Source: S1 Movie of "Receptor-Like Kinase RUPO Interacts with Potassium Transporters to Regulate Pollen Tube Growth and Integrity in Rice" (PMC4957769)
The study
The authors study RUPO, a receptor-like kinase of the CrRLK1L family in rice (Oryza sativa ssp. japonica cv. Hwayoung). They compare wild-type plants with T-DNA insertion and CRISPR mutants, and ask what the protein does in pollen.

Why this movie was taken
It is the wild-type reference for the in vitro germination assay; a companion movie shows mutant pollen. Grains from freshly opened florets are shed onto a solid agarose germination medium (boric acid, calcium nitrate, vitamin B1, PEG4000, 250 mM sucrose, pH 5.8) on a glass slide. The round dark objects are pollen grains. Transmitted-light microscopy, single panel, no fluorescent marker or stain; colours carry no label information. The printed clock is in minutes:seconds and runs from 00:00 to 15:04 over 186 frames, about 5 s apart if evenly spaced. There is no scale bar in the frames shown. How long the grains had been on the medium at 00:00 is not stated.

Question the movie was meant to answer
What do wild-type pollen grains do on germination medium over about 15 min, when, and how does this vary between grains?

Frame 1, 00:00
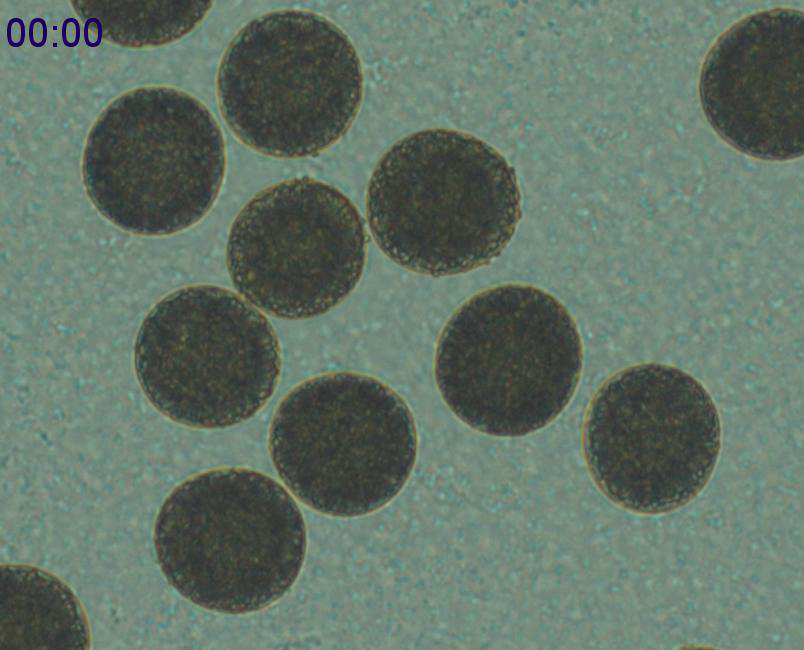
These are mature wild-type rice pollen grains, starch-packed and already rounded and turgid, with no tube visible yet. Each is normally a tricellular male gametophyte, in which a large vegetative cell encloses two sperm cells. Its wall has a tough exine over a pectin- and cellulose-rich intine, broken by a single lidded pore. The dense interior, which blocks transmitted light, is probably due mostly to starch-filled amyloplasts, resolvable as granules only near the thinner rim. Nuclei and sperm are hidden.

In grasses, grains shed with high water content can germinate within minutes. Water uptake raises turgor, and calcium gradients, actin and targeted secretion deliver membrane and wall pectin to the pore, where a tube emerges and grows at its tip. Boron crosslinks pectin, calcium supports signalling and wall stiffness, and sucrose and PEG limit osmotic swelling. Too much turgor for the wall means bursting. In Arabidopsis, the CrRLK1L receptors ANXUR1/2 help guard tube integrity, so the assay asks how wild-type grains handle this balance, as a baseline for RUPO mutants.

All nine complete grains look intact, with no expelled cytoplasm. Small bumps on a few surfaces are probably adhering particles or wall ornament, not emerging tubes. Hydration must have begun before the clock started; no pore can be identified confidently.

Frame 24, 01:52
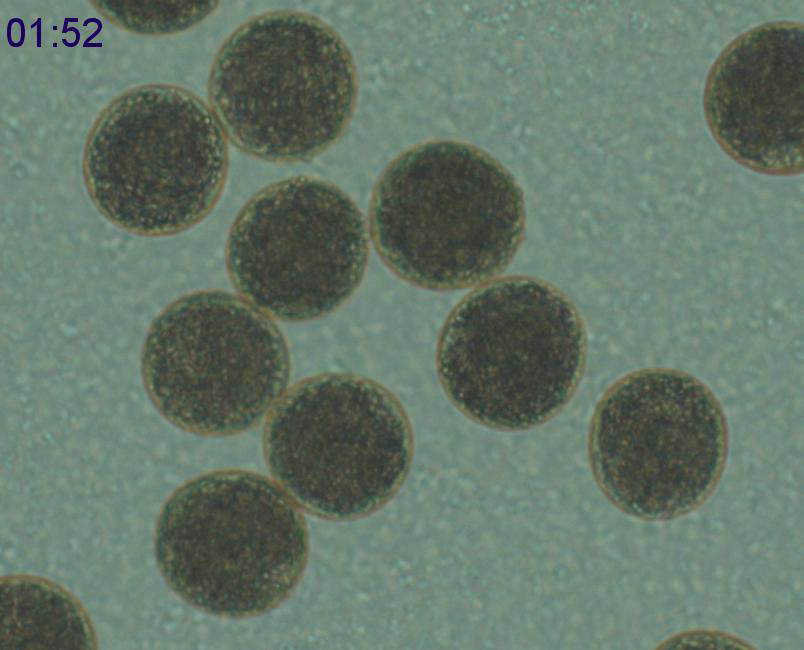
The grains are still in the pre-emergence phase. They are probably taking up water and reorganising inside while the wall holds: none of the nine complete grains has put out a tube or lost cytoplasm in the nearly two minutes shown. Most outlines are about 2–3% wider, which would fit slow swelling as water enters against the sucrose and PEG. The plane of focus has also drifted, however, softening the wall edges, so I would not treat this as measured growth.

Granules now show across more of each vegetative cell, and a paler granular margin separates the wall from the dense core. Hydrating cytoplasm and organelle movement could produce this, as streaming precedes tube emergence in other grass pollen, but the focus change could too. The surface bumps fade without ever lengthening, which supports the earlier reading that they are not tubes. Two neighbouring grains have come into contact, mainly because they shifted on the medium.

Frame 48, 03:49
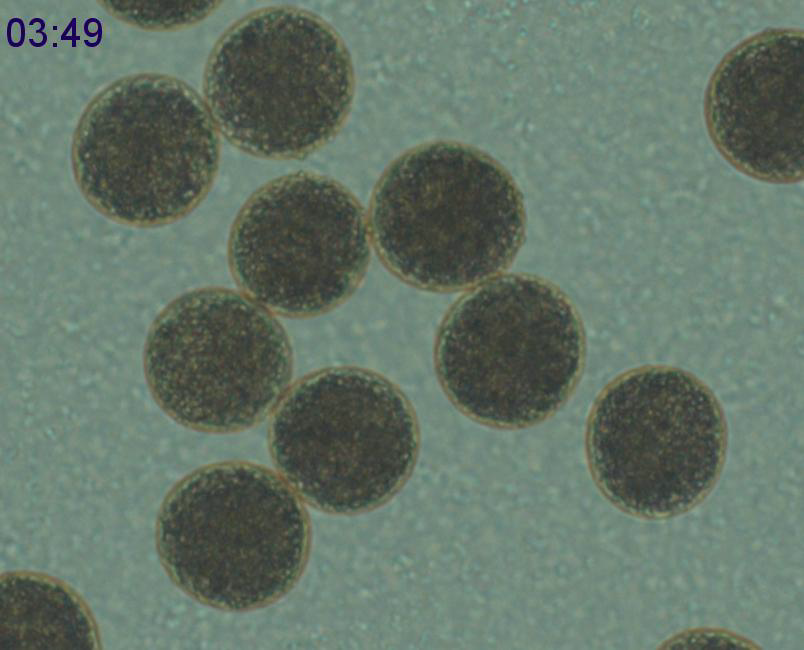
The grains remain in the lag before germination: none of the nine complete grains has extended a tube or burst by 03:49. Diameters change by only about 0–2%, too little to separate from focus variation, so any remaining swelling is slow and the wall and osmotic medium are containing turgor. The vegetative cells are probably still building the pore-directed calcium, actin and secretion machinery, none of it visible without labels.

Granules, probably amyloplasts and other organelles, stand out in a paler rim around each dense core, but focus softened and recovered during this interval, so this is not firm evidence of streaming.

One correction: the small surface bumps have sharpened again at the facing edges of two neighbouring grains, so their earlier fading was due to focus and said nothing about what they are. They have not lengthened, so they are not growing tubes, but one or more could be a raised pore rim or lid seen in profile. The slight shifts between grains look passive.

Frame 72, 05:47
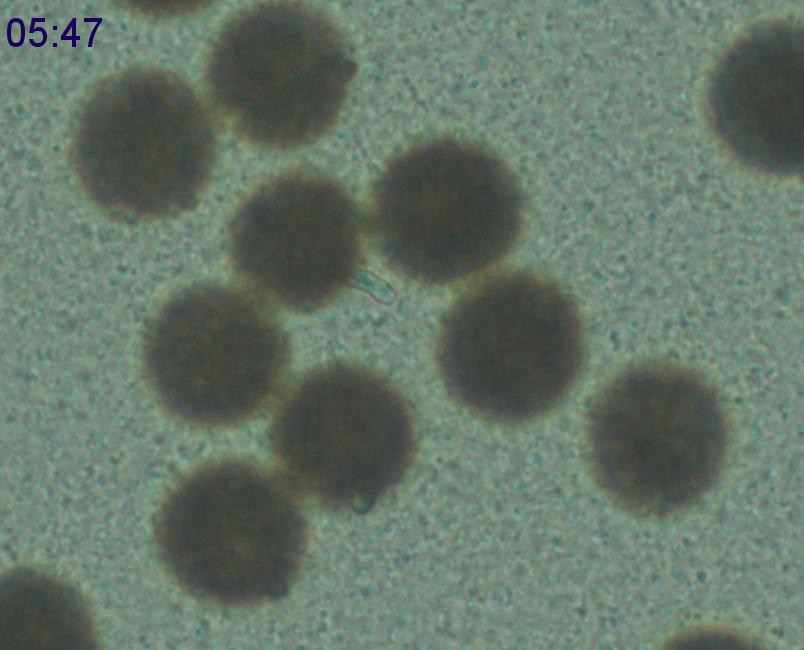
Germination has begun: one grain in the central cluster has broken its lag and sent out a pollen tube, first hinted at as a spot on its flank around 03:54 and unmistakable by 04:38–04:43. The tube then nearly doubles to about a third of a grain diameter by 05:47, staying narrow and intact. That fits turgor-driven growth with wall delivery confined to the tip, rather than cytoplasm spilling out. The tube is much clearer than the grain, so the dense starch has probably stayed behind so far.

At least three other grains now bulge at one small spot, most clearly between 05:08 and 05:47, probably pores opening. The focus moved to the tube's plane between about 04:30 and 04:45, so their exact start is uncertain and the grains' interiors are unreadable. The remaining grains show no clear tube, and none has burst.

Correction: this tube arose away from its grain's earlier bump; since grass pollen has one pore, that bump was probably not the pore.

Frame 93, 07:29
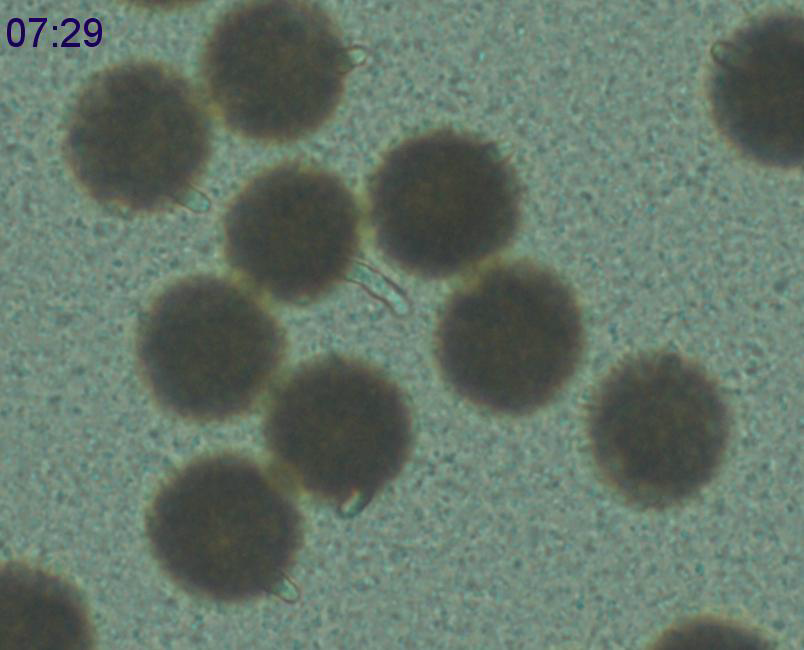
Germination has spread through the population: four more of the nine complete grains now have short, narrow tubes, making five. The flank bulges of 05:47 lengthen into clear, round-tipped projections, several within about a minute around 06:40, confirming that they were opening pores. This near-synchrony suggests that these grains reached the required hydration and turgor at similar times. One new tube curves along its own grain, and a grain cut off by the field edge probably has one too. At least one other has a faint protrusion, while the rest lag, perhaps from differences in maturity or water uptake, or because their pores are hidden.

The first tube keeps advancing to about half a grain diameter. Its tip covered roughly a fifth of a grain diameter per minute in its first minute and now covers about a tenth, without a visible pause. The early speed may have drawn on stored turgor or wall material, with tip secretion now setting the pace, though nothing here reports either. Its wall stays intact, and the clear tubes suggest that most starch remains in the grains. None has burst, so wall strength is holding against turgor at every opening seen.

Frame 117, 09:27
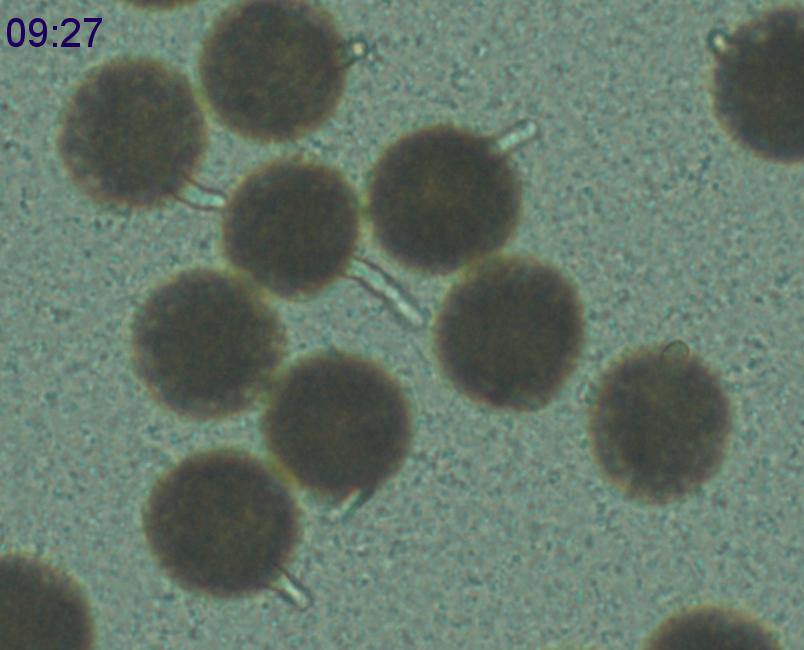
A sixth grain has now germinated: the grain that had only a faint protrusion extends a straight tube to nearly a third of its diameter. Two lagging grains are also starting. One pushes up a small rounded bump from about 08:08, which persists and is probably the pore lid lifting or a tube starting. The grain that the first tube is growing toward develops a slight bulge low on its flank over the same minutes, probably its pore opening. Only one complete grain still shows nothing, so onset differs by minutes even on shared medium.

The first tube grows on at the same steady pace, about a tenth of a grain diameter per minute, from about half to 0.6 of its grain's diameter. Such constancy would fit wall delivery at the tip keeping step with turgor. One neighbour's tube reaches this grain's flank by about 08:28 and then gains little visible length; it may be blocked or passing out of view. Two tubes, including the edge grain's, show only a bright tip and hardly lengthen, probably because they are angled out of focus. Sharper focus brightens the tubes, so I infer no change in contents. All remain narrow and unburst, so tip walls still contain turgor.

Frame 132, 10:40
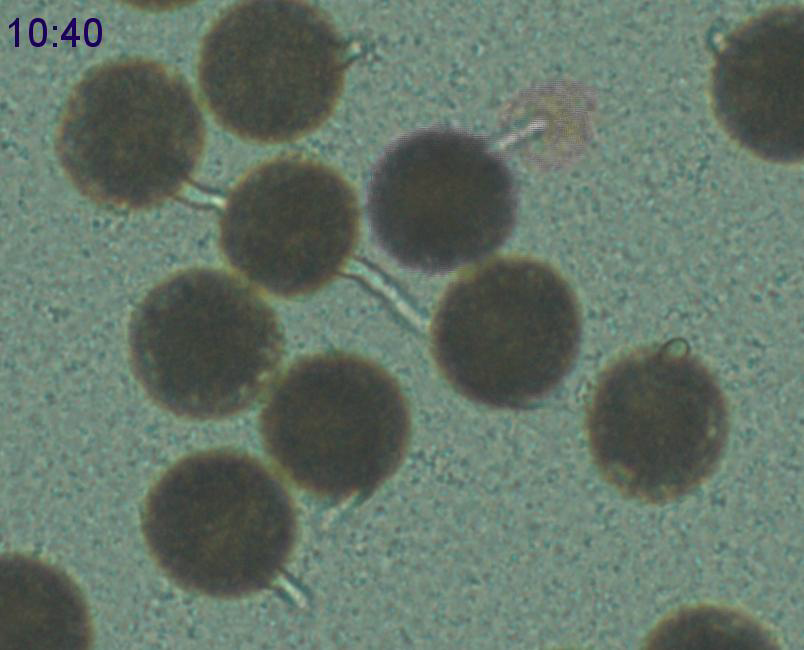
One pollen tube has lost the balance between turgor and wall strength. It was intact at 10:35 and has burst by 10:40, probably at or near its tip, expelling a granular cloud about 0.6 of a grain diameter wide. The cloud lies around the tip while the grain stays round, so the failure is probably in the tube rather than in the grain wall; this image seems to blend the moments before and after rupture, so it does not locate the breach precisely. The tip wall is the newest and most extensible, and cytoplasm driven out under pressure would spread this fast. The tube had been extending at about a tenth of a grain diameter per minute, then slowed to less than half that over roughly the last minute without stopping. Continued water uptake may have outpaced wall delivery or stiffening, a guess this movie cannot test. The granules are probably vegetative cytoplasm with organelles and some starch, though the grain remains dense.

Wild-type pollen therefore also bursts occasionally on this medium, so mutant bursting must be judged by its frequency and timing.

The first tube reaches its neighbour's flank, intact. That neighbour's own flank bulge is drawing out into a thin, faint projection, probably a new tube. The late grain's rounded bump is clearer but has not become a tube.

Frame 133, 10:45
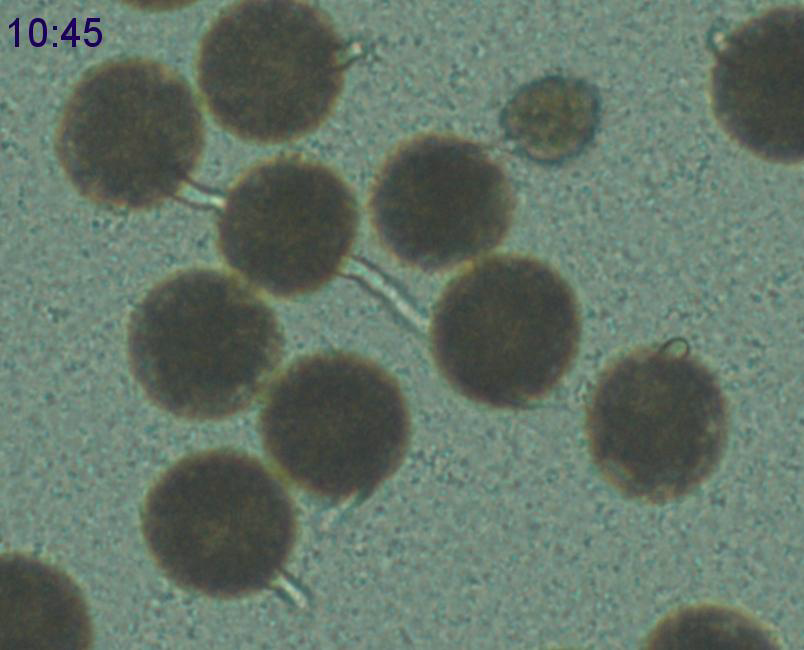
The burst pollen grain has finished its rapid discharge: the expelled cytoplasm is now a compact, granular, nearly round mass with a distinct edge, about two-thirds of a grain diameter wide. It is barely larger than at 10:40, so most of the outflow took only seconds, as expected when turgor drives contents through a sudden breach and then collapses. The mass stays together, probably because the cytoplasm is viscous or gelling, though new membrane at its surface is possible.

The grain remains round and dense, so much of its starch probably stays inside. It is about 6–10% narrower than at 10:35, depending on where its blurred edge is drawn, while its neighbours keep their size. The stretched wall has evidently recoiled as turgor was lost. If the grain shrank equally in all directions, that is roughly 17–27% of its volume, close to the 24–31% the mass would hold as a sphere; shrinkage could therefore account for most of what came out. Only a faint stub of tube is in view; the rest is hidden or out of focus.

The other tubes are unchanged and intact, so this failure is confined to one cell.

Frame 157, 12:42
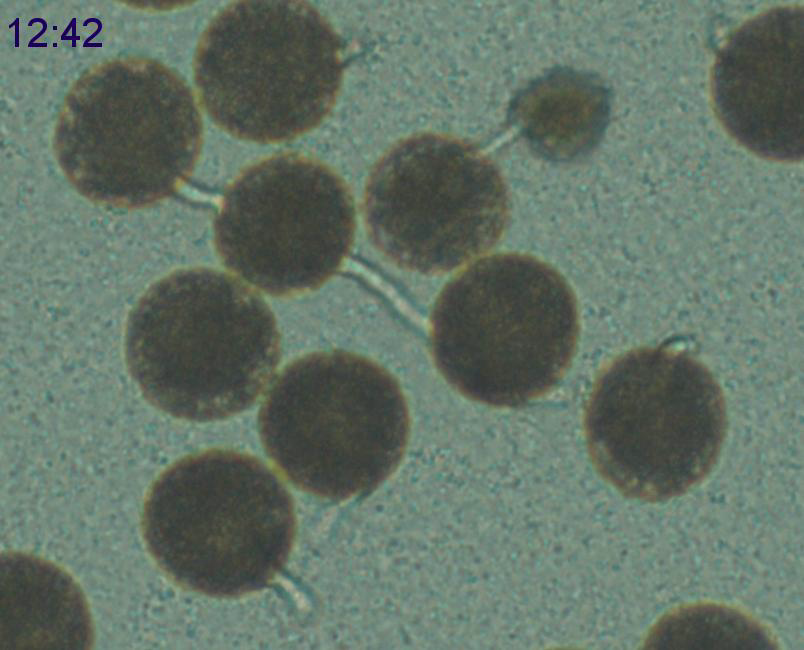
Two late pollen tubes become visible while the burst grain settles. The grain touched by the first tube now clearly has its own: a thin, faint tube leaves its lower flank and crosses roughly two-thirds of the gap toward the late grain by about 11:40. The late grain's rounded bump tilts and stretches into a short, slanted projection by about 12:08, probably a young tube rather than a lifted lid. The curving tube beside the lowest grain also lengthens a little, whereas the lowest grain's tube and the one pressed against a neighbour hardly change; tips under neighbours could still be growing. So extension continues in some cells and has nearly stopped in others, as expected if each tip balances turgor and wall delivery for itself.

The burst grain's discharge is essentially over, and its tube survives as a narrow sleeve between the grain and the expelled cytoplasm. The mass hardly widens, but moves about a tenth of a grain diameter farther from the grain, mostly by 11:24, perhaps pushed by a last slow outflow. Its dense centre now has a paler rim, suggesting that organelles and starch are settling apart from thinner cytoplasm, though focus may contribute. The grain does not shrink further, so its stiff wall probably holds its shape without much turgor. Its interior turns mottled, but intact grains do too, so this is not evidence of emptying. No second grain bursts.

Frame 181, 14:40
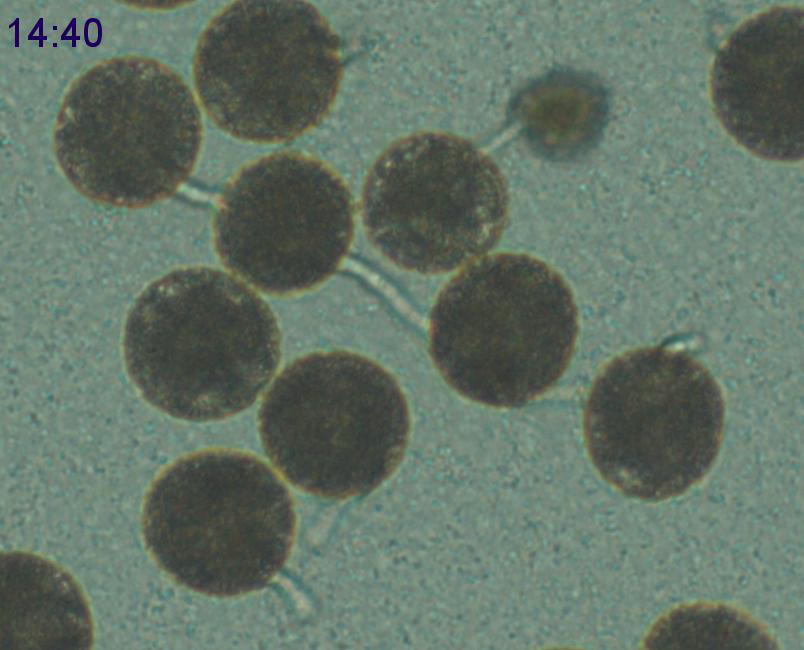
Pollen tube growth continues slowly in a few grains. The late grain's slanted projection extends a little further, to about 0.3 of a grain diameter, so it is a real tube that began minutes behind the first ones. The faint tube from its neighbour completes its crossing of the gap to the late grain's flank. The curving tube near the lowest complete grain also lengthens and develops a clearer rounded tip, while the lowest grain's own tube stays about the same length. Such localised, gradual extension fits continued wall delivery at the tip under sustained turgor. The first tube may still be growing beneath its neighbour.

Eight of the nine complete grains have now formed a tube. The ninth shows none, though its pore may be hidden, but it has not been idle: it is now about 6% wider than when filming began, whereas the other intact grains have changed by about 3% or less. Water is probably still entering it, and with no visible tube to extend, the added volume stretches the whole grain wall. The burst grain's expelled cytoplasm stays the same size, so its discharge is over, and no second grain bursts.

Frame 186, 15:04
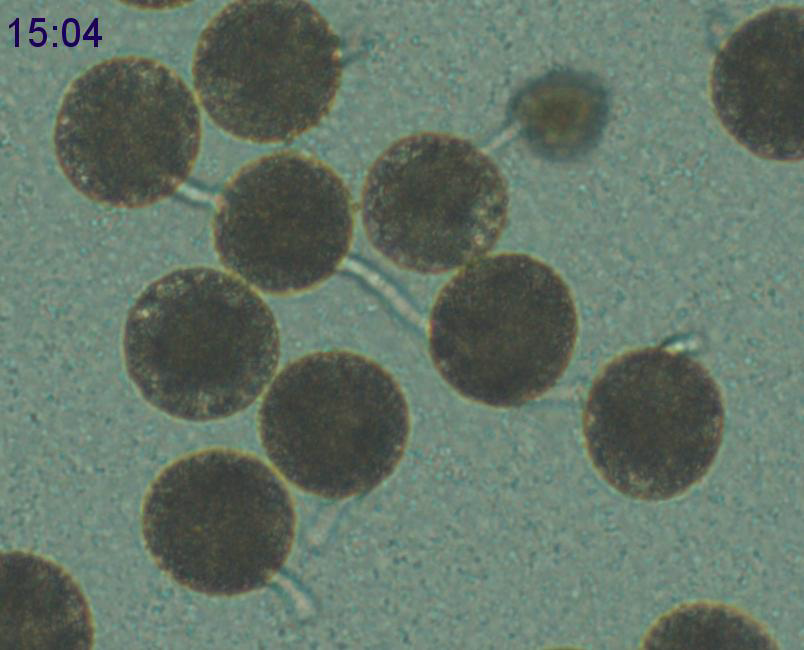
The germinated grains hold steady through these last 24 seconds: no tube visibly lengthens, no new one emerges and no second grain bursts. At the slow rates seen earlier, growth over so short a time would be hard to detect, so this does not show that tip secretion has stopped. The exposed tube walls are still containing turgor. The expelled cytoplasm keeps its size and place, and the burst grain stays round, supported by its stiff wall. Pale granules at the grain margins change pattern from moment to moment, including in the burst grain. Organelle movement could contribute, but flicker and focus prevent a firm reading.

Over the whole recording, eight of nine complete wild-type grains made tubes, with visible onsets spread from just before four minutes to about eight. One of the eight burst. One grain never showed a tube and instead widened by about 6–7%, roughly a fifth in volume if it swelled evenly, without bursting. Visible tubes stayed shorter than a grain diameter, though some tips may be hidden. This small sample is a baseline, not a burst rate, and by itself does not reveal what RUPO does.

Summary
Rice pollen germinates when a hydrated grain's vegetative cell pushes a tube through its single pore. Turgor drives extension, while secretion of membrane and pectin is thought to keep the tip wall both extensible and intact; neither process is labelled here. The nine complete wild-type grains first passed through a lag, round and intact, until one tube was hinted at around 03:54 and became clear by 04:38–04:43. Other pores bulged by 05:47, and five grains had tubes by 07:29 and six by 09:27. Two more began as bulges around 08:08 and had become visible tubes by about 12:08, making eight of nine. The first tube extended quickly for about a minute and then at a steady, slower pace; some later tubes stalled while others kept growing. Visible tubes stayed narrow and shorter than a grain diameter. One tube ruptured, probably near its tip, between 10:35 and 10:40. It expelled a cohesive cytoplasmic mass within seconds, and the grain narrowed by about 6–10% but stayed round. The other tubes held through 15:04. One grain never showed a tube and swelled instead.

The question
The movie answers the question partly. Wild-type grains wait, germinate through one small site and extend a short, narrow tube that usually stays intact. Visible onsets run from about 03:54 to about 08:08, with several tubes becoming clear near 06:40. Frame 00:00 shows ungerminated grains; 05:47 the first tube and bulging pores; 09:27 six tubes and a late bump; 12:42 the burst and the last two tubes; and 15:04 the final state: seven intact tubes, one burst and one grain without a visible tube. Exact onsets, growth rates and final lengths are limited by focus drift, hidden tips and unknown prior hydration. In the companion mutant movie, several grains discharge granular cytoplasm straight from the grain within the first four minutes, with no tube seen beforehand, unlike the late burst here from an established tube. The two clocks may not start at the same time after plating. Nine grains cannot set a burst rate, and this movie alone does not test RUPO's role.

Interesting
1. The only grain without a visible tube is also the one that swelled most: about 6–7% in diameter from start to end, against about 3% or less in the other intact grains. A growing tube may relieve expansion of the grain, or an unopened pore may leave the whole wall to take the strain. The swelling is well supported; the link rests on one grain. Counting tubeless grains and their widths in a larger field would test it.

2. The first tube advanced about a fifth of a grain diameter per minute at first, then about a tenth, steadily, from 05:47 until it met its neighbour near 10:35. Stored turgor or wall material may support a quick start before secretion sets the pace. The slowdown is moderately certain, its cause is not; focus-tracked growth under different osmolarities or secretion inhibitors would separate these explanations.

3. The burst grain's shrinkage roughly matches what it expelled: about 17–27% of its volume lost, against 24–31% in the mass if spherical. Elastic recoil of the stretched wall may therefore have supplied most of the outflow, leaving most starch behind. Confidence is low because the edges are blurred and the mass may be flattened; three-dimensional imaging with a membrane-impermeant dye would test it.

